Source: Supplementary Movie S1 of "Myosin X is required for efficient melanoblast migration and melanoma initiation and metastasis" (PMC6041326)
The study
The authors use Myo10 knockout mice, a mouse melanoma model, and mouse melanoblast and melanoma cell lines with Myo10 knocked down to ask what this actin-based motor does in cell protrusion, migration and tumour behaviour.

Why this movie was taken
It follows Myo10 and actin together in a living B16F1 mouse melanoma cell inside a 3D collagen matrix. The cell was co-transfected with GFP-Myo10 and mCherry-Lifeact, which labels F-actin; no knockdown is described for it. The two channels are shown side by side in greyscale: GFP-Myo10 left, mCherry-Lifeact right. Confocal imaging at 37 °C and 5% CO2; each frame is a maximum projection of 17 slices, 0.5 µm apart (8 µm range). Frames are stated to be 5 min apart over 30 min, played at 1 s per frame; the file has 11 frames, more than that interval and duration would give, so the total time is uncertain. Scale bars 10 µm.

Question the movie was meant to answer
Where are Myo10 and F-actin in a cell in 3D collagen, and how do their distributions and the cell's shape change over time?

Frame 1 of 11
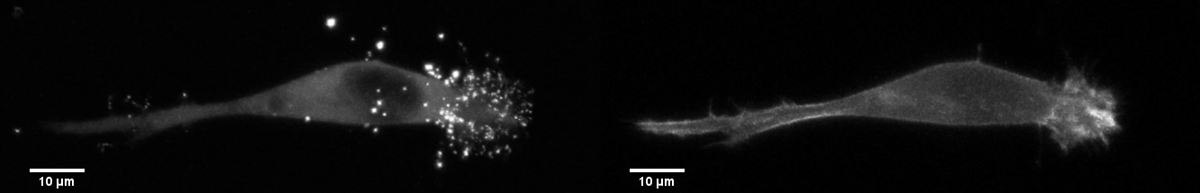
This B16F1 melanoma cell is polarised along one axis in the collagen, with a broad protrusion at one end, the cell body in the middle and a long, thin process at the other. In other cells, Myo10 is a motor that walks along bundled actin toward the barbed ends, where filaments grow, so it collects at filopodial tips. Its tail binds phosphoinositides and integrins, and in U2-OS cells its FERM domain is needed to activate integrins at those tips and attach them to matrix (PMC8456781). The movie asks whether Myo10 keeps to such sites as the protrusion remodels in 3D.

At this moment Myo10 is concentrated as dozens of bright puncta in and around the broad end, while a diffuse pool fills the cytoplasm and is dimmer over the oval nucleus. Lifeact shows that the same end is an irregular, ruffled F-actin mass with fine spikes and a dense patch near its edge. Many puncta lie at or beyond the visible actin margin, as expected for tips of filopodia whose shafts are too thin and dim to resolve. Of the isolated spots farther out, the large one nearest the nucleus stands over a short actin spike from the cell body, so it is probably a tip; the others could be tips or shed material.

The thin process holds lengthwise F-actin and about a dozen small, dim Myo10 puncta, mostly beside its side spikes. The broad end is probably the front, but one frame cannot show direction of travel.

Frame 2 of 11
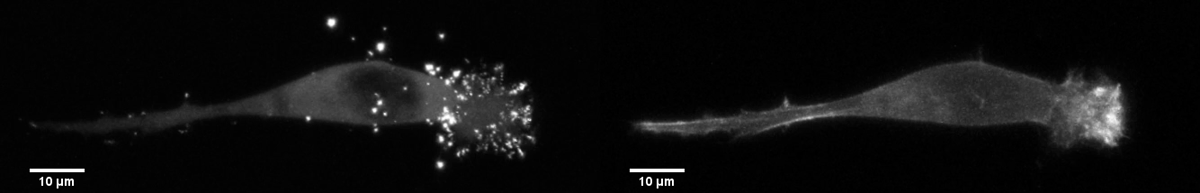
The cell rebuilds the actin at its broad end within one interval, while the nucleus and cell body stay in place. The single dense Lifeact patch has given way to several along a blunter distal edge, which sits only about a micrometre farther out. The region near the neck has lost some F-actin signal. Assembly has probably shifted to new sites along the edge as older network came apart, although folding of ruffles in the projection could add to the brightness.

Myo10 has shifted too: many puncta now rim the distal margin, fewer lie over the middle, and a cluster remains at the neck. That fits motors gathering where new filopodial tips form, but single puncta cannot be tracked across this gap.

The largest spots outside the cell barely moved. The farthest has no actin detectable under it, which fits material held on the matrix, but the one beside the nucleus grew brighter and still stands over an actin spike, so it is more likely a long-lived filopodial tip. Along the thin process, several small Myo10 puncta and actin side spikes have gone, while one spike with a Myo10 punctum at its end has thickened, so these protrusions differ in lifetime. The lengthwise F-actin persists.

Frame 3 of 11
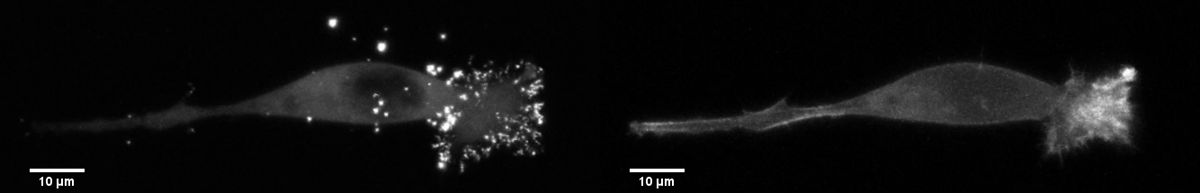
The cell now widens its broad end into a many-cornered protrusion while the nucleus and cell body hold still, so the front is exploring more than pulling the cell along. The distal edge has advanced about 2 µm, and Lifeact shows one distal corner drawn out into an arm ending in a dense actin knob. A dimmer lobe flares sideways near the neck. Actin assembly is probably concentrated at a few corners, though the knob could also be a folded or collapsing ruffle.

Myo10 now separates more clearly from bulk F-actin: its puncta line the distal margin and corners and cluster near the neck, leaving mostly diffuse signal over the actin-rich centre. This supports recruitment to filament ends or membrane at the edge rather than to F-actin in general.

Along the thin process, one side spike has lengthened from a widened base, with small Myo10 puncta near its tip, so not all the spikes there are being lost.

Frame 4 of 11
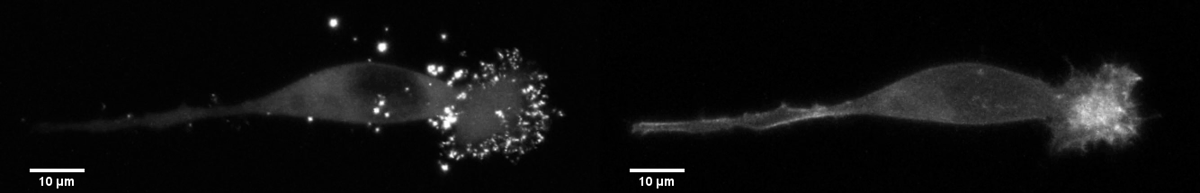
The cell swaps the dense actin knob at its front for a broader, thinner sheet, rounding out the many-cornered protrusion. Lifeact is now brightest in the middle, with a dimmer fringe carrying fine spikes and only a small bright tip near the former knob. The knob was therefore short-lived: its network may have disassembled or a folded ruffle may have spread out, which these frames cannot separate.

Myo10 puncta form a clearer arc around this fringe, while the actin-rich centre holds mostly diffuse signal. A few puncta reach beyond the main distal edge, where a faint Lifeact spike also extends, fitting motors at filopodial tips.

Near the neck, the sideways lobe has shrunk, while a bright Myo10 punctum that already stood off its edge sits about half a micrometre farther out. A faint trace of F-actin lies beside it, so it is more likely the end of a dim protrusion, or a piece of one, than bare material on the matrix. The long side spike on the thin process has shortened to a stub on its widened base, among small bumps, and the nucleus still has not advanced.

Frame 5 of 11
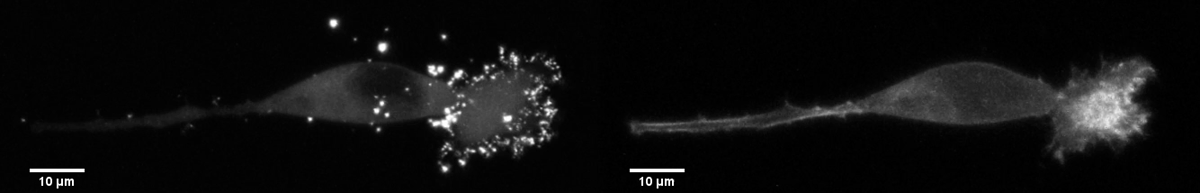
The cell pushes its front outward again, mainly at the distal corner where the actin knob had collapsed. That corner grows by about 2.5 µm into a broad lobe, and the rest of the distal edge advances 1-1.5 µm, leaving a notch between them. Losing the knob therefore did not end protrusion there. Lifeact is dim over much of the lobe but patchy and bright along its notch side, probably where new branched network or a folding ruffle is denser.

Myo10 puncta follow the new outline, including the lobe's margin, while the actin-rich centre keeps mostly diffuse signal. This strengthens the case that Myo10 is re-recruited to advancing edges. The faint spike beyond the distal edge has gone.

Near the neck, a side lobe re-extends toward the outlying Myo10 punctum, with more puncta around it, so a cellular link is more plausible than shed material. At the other end, the tapered shoulder of the body draws about 1 µm toward the front, so the thin process begins farther forward. The side spike on the process lengthens again from its persistent base, and small actin bumps appear where the process meets the body. The nucleus has moved by no more than half a micrometre.

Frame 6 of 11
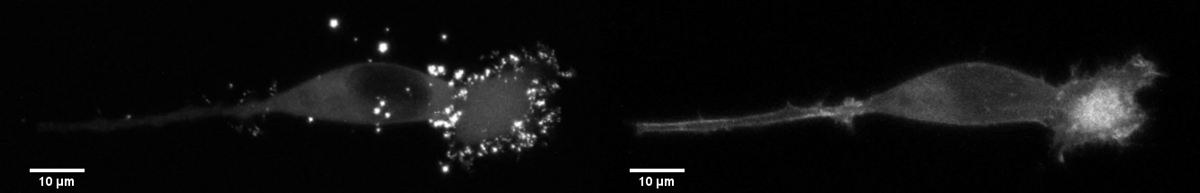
The cell builds up a second site of protrusion, at the base of its thin process where the body has been tapering back. Lifeact brightens there into a compact cluster with short side spikes, growing from the small bumps seen before, and many small Myo10 puncta appear around it, several out to the sides. Local actin assembly can therefore start well away from the broad end, and it probably recruits Myo10 to new filopodial tips. The body's shoulder draws in by about another micrometre beside it, while the nucleus barely moves; whether the new spikes help or only accompany that retraction is not shown.

At the front, the distal lobe persists but its dense notch-side actin thins, and short bright bars now lie near its far corner. From that corner a thin Lifeact spike points outward, and Myo10 puncta reach about 2 µm farther out along it, so a filopodium with Myo10 toward its tip is resolved here. The actin-rich centre remains mostly diffuse for Myo10. The bars could be bundles or folded membrane.

Near the neck, the side lobe narrows into a bright spike with Myo10 puncta near its end. The outlying punctum stays just beyond it with only a trace of F-actin beside it, so a continuous link is likely but still unproven.

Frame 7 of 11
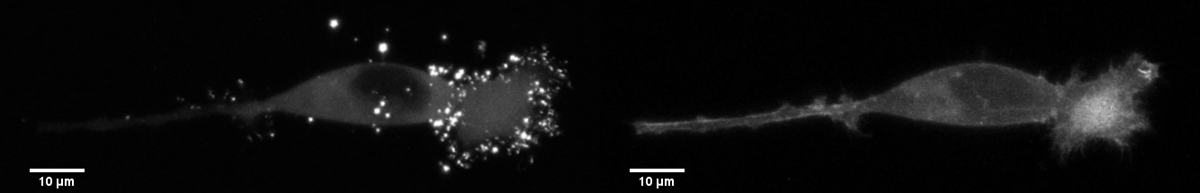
The cell pauses its advance and reworks actin in place. The distal edge, the projected area of the front, the body's rear shoulder and the nucleus all stay within a few tenths of a micrometre or a few per cent of where they were. Lifeact dims over the dense middle of the front and its total signal falls by almost a tenth, so some of the central network has probably come apart, although a flattening or less well captured centre would also look dimmer. At the edges, the neck-side spike broadens into a lobe edged with fine spikes and new spikes rise from the opposite margin, so small protrusions continue without net spreading. The outlying Myo10 punctum stays put just beyond this lobe, still with only a trace of F-actin beside it.

Myo10 puncta keep to the margins and neck, with little change over the dimming centre. The bars at the far corner have become a brighter, curved structure, so they outlasted one interval, but bundles and a fold both remain possible.

At the base of the thin process, the compact actin cluster opens into longer side branches flanked by Myo10 puncta, confirming that this second site is growing. A faint Myo10 thread now joins the large spot beside the nucleus to the cell body, supporting its reading as a filopodial tip.

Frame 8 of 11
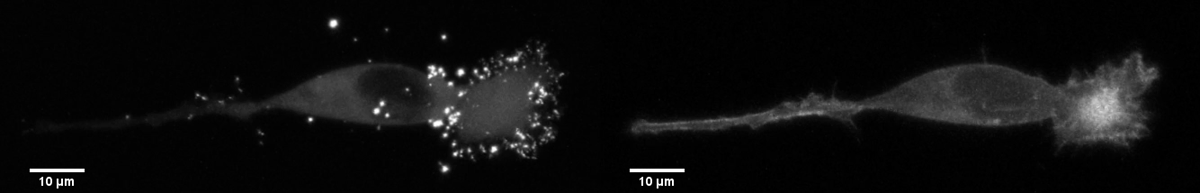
The nucleus begins to move toward the front: both its rear and front borders shift forward by about 1 µm, after staying almost still until now, and the tapered body behind it draws in. The trio of Myo10 puncta overlying the nuclear region does not go with it, and the neck clusters also hold their places, so these puncta are not attached to the nucleus. They more likely sit at fixed points on the cell surface or matrix. Rear contraction or a pull from the front could move the nucleus, but neither is reported here.

The cell also loses the large Myo10 spot that had stood beside the nucleus, while the actin spike beneath it, faint in the last few frames, becomes clear again. Neighbouring outlying spots stay unchanged, so the loss is not a general focus shift. The spike persists under the site, so the tip has probably shed or dispersed its Myo10 while the filopodium remains.

At the front, F-actin is again slightly more concentrated in the middle, the neck-side lobe pulls back, and the curved far-corner structure breaks into smaller spikes, while Myo10 still rims the margin. At the base of the thin process, thin spikes remain on both sides, the one away from the nucleus-side spike still several micrometres long, and some Myo10 puncta lie near their ends.

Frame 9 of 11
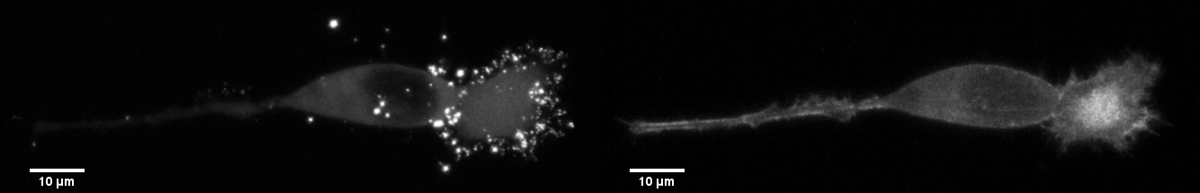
The nucleus advances by about another micrometre and the body's rear shoulder draws in by a similar amount, so the whole body is now shifting toward the front. The nuclear-region and neck Myo10 clusters keep their places as it passes. Beside the nucleus, a much smaller Myo10 punctum with a faint thread reappears where the large spot had vanished, although the actin spike there is no longer visible. This fits a filopodium reloading its tip with Myo10 at the same site, its shaft too thin to resolve.

The cell fills in its front's distal corner and moves the strongest edge assembly to the side facing away from it. The curved Lifeact structure has blended into a smooth, dim lobe. On the opposite side of the distal edge, which gains nearly 2 µm, a new bright actin patch appears with two thin spikes pointing outward. A bright Myo10 punctum sits at the end of the longer one, a clear case of Myo10 at a filopodial tip. The dense actin centre persists and still lacks matching Myo10 enrichment.

The far end of the thin process sends out fine actin spikes, each with Myo10 just beyond, so even this end can protrude. At its base, the spike on one side has gone and the other side carries a broad, ruffled actin fringe with fewer Myo10 puncta.

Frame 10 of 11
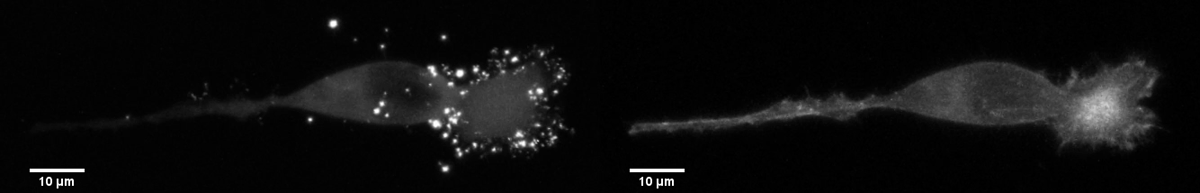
The cell splits its front again: actin protrusion persists at the two distal corners while a notch deepens between them. In Lifeact, the lobe that had just filled in breaks into separate arms with a curved, brighter tip, and fine spikes rise from the neighbouring margin. On the opposite side the bright patch has spread out, but a thin spike still points outward about 1 µm to the side of the earlier one, with a dimmer Myo10 punctum at its end. Either that filopodium swung and lost some of its tip Myo10, or a new one replaced it; tip protrusion goes on there.

Myo10 puncta thin out along the indented edge and remain dense around both corners, so they follow the changing margin. One compact cluster beside the actin-rich centre stays in place, perhaps anchored to membrane or matrix adhesions.

The nucleus moves forward by a further half to one micrometre and the body's shoulder follows, while the Myo10 puncta overlying the nuclear region stay where they were. The small Myo10 punctum beside the nucleus brightens, with a thread to the cell, so that tip is still gaining Myo10.

The far end of the thin process loses its spikes. At its base the actin fringe resolves into side spikes again, flanked by Myo10 puncta, so this second site remains active.

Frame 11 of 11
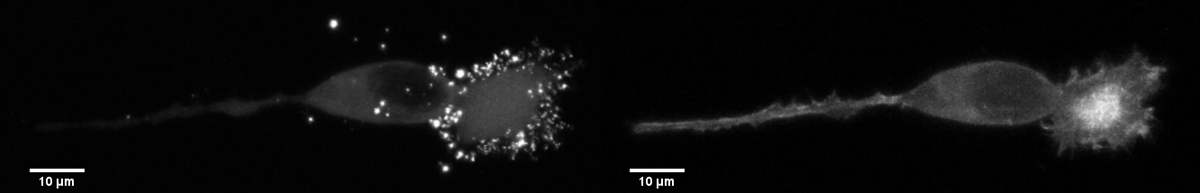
The cell carries its body forward again: the tapered shoulder leading into the thin process moves about 1.5 µm toward the front, and the nucleus moves roughly 1 µm with it, leaving a shorter, rounder body. The nucleus has come close behind the neck, yet the neck itself and its Myo10 clusters stay put, so body and nucleus are being drawn toward a fixed constriction. Actomyosin contraction at the rear or traction from the front could do this, but neither is labelled.

At the front, which enlarges by about a tenth in projected area, Lifeact brightens into a compact central mass, while the distal corner sends its actin-rich tip about 1 µm farther out. The notch beside it remains, and the curved tip and fine spike seen earlier are replaced by new short projections. Cytoplasm displaced from the shrinking body may be filling the front. Myo10 puncta become denser around this corner and the margin, still without matching the bright actin centre. Across the movie, this supports Myo10 following protrusive edges, while its fixed neck and nuclear-region clusters form a separate, held pool that the nucleus slides past.

Along the thin process, most flanking Myo10 puncta disappear although short actin side spikes remain, so an actin spike there does not always carry detectable Myo10. The lengthwise F-actin persists.

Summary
This melanoma cell pushes an actin-rich front into collagen while a long rear process stays attached. Using the stated 5 min interval, the movie lasts 50 min, but about 30 min if the stated duration is right. By frame 4 (15 min), the compact, ruffled front has opened into a spread protrusion with Myo10 puncta around its rim. By frame 6 (25 min), a distal lobe has grown and a second protrusive site has appeared at the base of the rear process. Lobes and spikes then form and withdraw, while a dense actin centre persists to frame 11 (50 min).

The front gains 7-8 µm and its projected area roughly doubles. The body's rear shoulder moves forward by a similar 7-8 µm, step by step with a pause near frame 7, and the rear process thins. The nucleus lags: it moves only about 1 µm up to frame 7 (30 min), then advances about 1 µm per frame, some 4 µm in all. The neck barely moves. Protrusion thus comes first and the nucleus follows later, with cytoplasm probably shifting forward.

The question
The movie answers partly. Myo10 sits mainly in puncta at the front's margin and neck, with a diffuse cytoplasmic pool and smaller puncta beside rear side spikes. F-actin fills the front, forms fine spikes and runs lengthwise in the rear process. The two overlap incompletely: only a few per cent of the front's punctate Myo10 lies more than 4 µm inside the actin margin, although that interior comes to hold over a quarter of the front's F-actin. As the edge changes, the rim of Myo10 follows. Tip localisation is resolved for a few filopodia, as in frames 4, 6, 9 and 10, but not for most puncta. One cell without a knockdown cannot show that Myo10 drives protrusion.

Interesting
First, Myo10 has a fixed pool as well as a mobile one. Once a slight common drift is removed, the nuclear-region group, the neck clusters and a punctum at the body's lower margin hold position to within about half a micrometre, most to about 0.2 µm, while the nucleus slides some 4 µm past and the body retracts to that margin punctum. They are therefore not fixed to the nucleus and could mark matrix adhesions or residue on collagen. A large spot beside the nucleus behaves differently: it stands over an actin spike, vanishes in frame 8 and returns smaller at the same place, as a filopodial tip might. I am confident of the persistence, less of its cause. Faster imaging with labelled collagen, membrane and integrin, plus FRAP, would test this.

Second, the neck stays fixed as the front expands, and the nucleus waits, then moves to within a few micrometres of it. The neck may be a tight collagen pore, though collagen is not shown, and the nucleus has not yet gone through. In other cells in 3D collagen, the nucleus slows at a pore and then deforms to pass (PMC6627020). My confidence is moderate. Imaging collagen and a nuclear marker for longer, then varying pore size, softening the nucleus by lamin A/C depletion or inhibiting myosin II, would test it.

Third, the rear process repeatedly makes side spikes, often with flanking Myo10, while its lengthwise actin persists and its far end stays in place. It may retain protrusive capacity while serving as an anchor. The spikes are clear; the anchoring is a guess. Laser-cutting the process and locally activating Rac or Cdc42 would test both roles.

